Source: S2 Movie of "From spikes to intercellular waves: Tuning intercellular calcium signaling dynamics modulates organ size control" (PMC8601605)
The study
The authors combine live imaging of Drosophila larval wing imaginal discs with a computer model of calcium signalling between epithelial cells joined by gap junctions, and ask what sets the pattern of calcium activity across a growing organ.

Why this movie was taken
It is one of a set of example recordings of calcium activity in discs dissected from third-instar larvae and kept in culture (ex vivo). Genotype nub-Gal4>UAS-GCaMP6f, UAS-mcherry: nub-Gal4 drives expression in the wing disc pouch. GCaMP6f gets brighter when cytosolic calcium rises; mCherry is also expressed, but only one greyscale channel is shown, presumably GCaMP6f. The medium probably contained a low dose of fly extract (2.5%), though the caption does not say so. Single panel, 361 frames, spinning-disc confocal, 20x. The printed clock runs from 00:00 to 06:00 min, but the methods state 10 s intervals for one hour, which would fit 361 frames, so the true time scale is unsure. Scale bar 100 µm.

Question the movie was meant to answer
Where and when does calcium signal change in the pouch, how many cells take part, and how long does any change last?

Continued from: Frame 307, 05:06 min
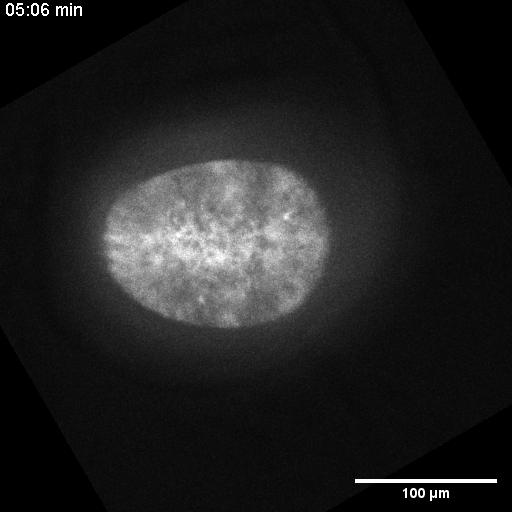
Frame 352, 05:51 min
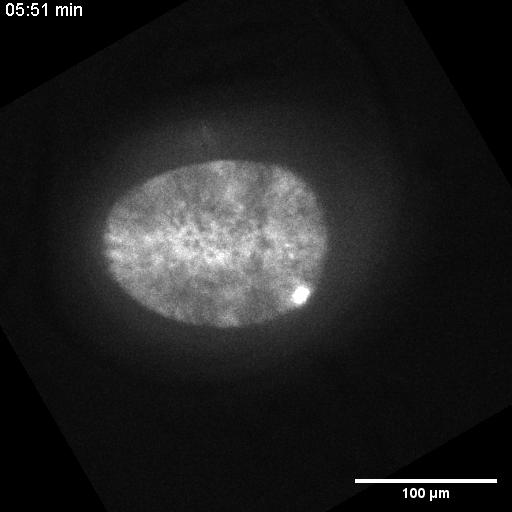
The pouch cells recruited neighbours several more times, returning to rest between events. A spot beside the dim stripe at 05:11 became a group about 33 µm long by 05:14, split into two lobes, rejoined, spread to the stripe and ended there at 05:17. Groups at and just inside the pointed-end margin fired alongside it. The marginal cells flared again from 05:18, and their last glow at 05:21 lay about 20 µm further toward the tip, as in a dying pulse. Two spots across the central band started on their own at 05:20-05:21.

At 05:24-05:28 another pointed-end group reached about 35 by 19 µm along the opposite margin, and by 05:36 the pouch was quiet. A short chain of interior cells then fired at 05:37-05:39.

At 05:44 a compact group at the blunt end became a limited transient: it spread inward along the central band to about 37 by 24 µm by 05:48 while marginal cells behind it recovered, and ended by 05:51. Two separate marginal groups fired on either side of it, one of them about 16 µm across at 05:51. IP3 is probably still generated locally and recruits some neighbours before ER channels inactivate. Intense release this late argues against exhausted stores, and the mottled band persists between events.

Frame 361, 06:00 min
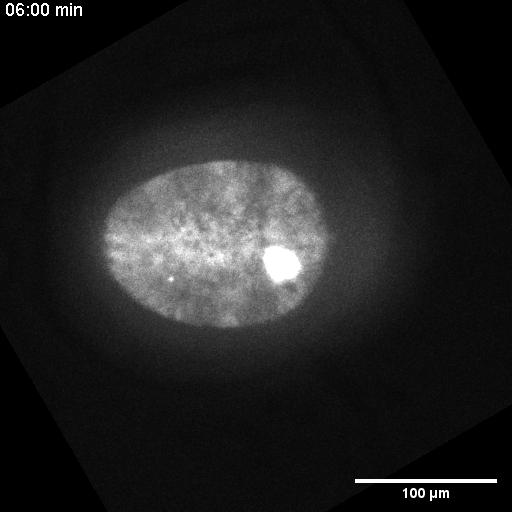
The pouch cells end the recording with coupled release again: a small intercellular transient is growing beside the dim stripe as the movie stops. The marginal group had shrunk to a faint spot by 05:52, when a separate group about 10 µm across fired over the central band. Weak speckles just inward at 05:54 preceded an intense group about 29 µm across at 05:55 that became two-lobed at 05:56, as if a few releasing cells, perhaps primed by the earlier firing, recruited neighbours.

Marginal cells then recovered, leaving an inner strip at 05:57 and a group about 20 µm across at 05:58. That remnant was not dying: by 06:00 it had recruited cells to about 30 µm. Its centre moved inward at the usual 4 µm per frame or somewhat faster, which fits IP3 and calcium passing through gap junctions ahead of channel inactivation and SERCA uptake.

Brief spikes elsewhere recruited no one, so excitability persists but responses remain local.

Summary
Wing pouch cells hold cytosolic calcium low, release it in brief bursts, and sometimes recruit neighbours. From other work, IP3 opens ER channels and SERCA restores rest, and in wing discs long-range spread needs the IP3 receptor, SERCA and the gap-junction protein Inx2 (PMC4980486). GCaMP6f shows only the calcium.

Firing began as isolated spikes (00:00-00:09). A limited intercellular transient followed at 00:13-00:22. From 00:32 several groups started separately, grew, met and merged, covering about 28% of the pouch at 00:47, then ended by 00:58. The pouch was almost silent until 01:13, and activity then alternated between spikes, local transients and lulls. Larger transients returned at 02:21-02:39, 03:12-03:23 and 04:05-04:25, smaller ones continued to 05:50, and another was growing at 06:00.

Fronts usually moved about 3-6 µm per frame while cells behind them recovered, which fits regenerative release but does not prove it. Spread always ended before crossing the whole pouch, probably where too little IP3 reached cells ready to respond. Late strong release argues against run-down.

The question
The movie answers most of it. Calcium rose at the margin, in the interior and around the central band throughout the recording, with bursts and lulls rather than an obvious rhythm. About 85% of the pouch fired at some time, but never all at once. Participation ranged from one or a few cells (00:51, 06:00) to probably many hundreds (00:47, 04:13). Spikes lasted about one to five frames, small groups up to about seven, larger transients about ten to twenty, and the merged burst about twenty-five.

Those are seconds by the clock, but ten times longer at 10 s intervals, which I favour: another recording of this study with the same number of frames has a clock advancing 10 s per frame, and the fronts here would then move at about 0.3-0.6 µm/s, close to published disc bursts (0.51 µm/s, lasting about 44 s; PMC4980486). Saturated GCaMP6f hides amplitude and cell borders are unresolved. One disc cannot establish a general pattern.

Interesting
1. Active groups repeatedly had an edge along nearly the same line at the dim stripe (00:38, 00:56, 02:34, 04:11, 06:00), yet some crossed, and cells in it fired alone (03:32). Coupling or ER release may be weaker there, perhaps at the anterior-posterior boundary. The edge is clear; its cause and identity are uncertain. Test: add a compartment marker, measure dye or photoreleased-IP3 passage, and knock down innexins.

2. The blunt-end margin changed shape at 03:58 and 04:04, each time just after cells there had begun to fire, before the large 04:11 transient. Calcium may have driven local contraction, or an outside movement may have affected both. Confidence is low, from a few events in one disc. Test: image myosin with calcium, and indent discs with and without phospholipase C or IP3-receptor knockdown.

3. Front speed stayed similar in small and large transients, and sites fired again after short rests: about four frames at one marginal site (00:34-00:38) and nine between peaks in a stripe cluster (03:32-03:41). Speed may depend on local release and coupling, and extent on IP3 supply or recovery. Confidence is moderate for speed, low for mechanism. Test: uncage graded IP3 at varied intervals, segmenting cells with a membrane marker.

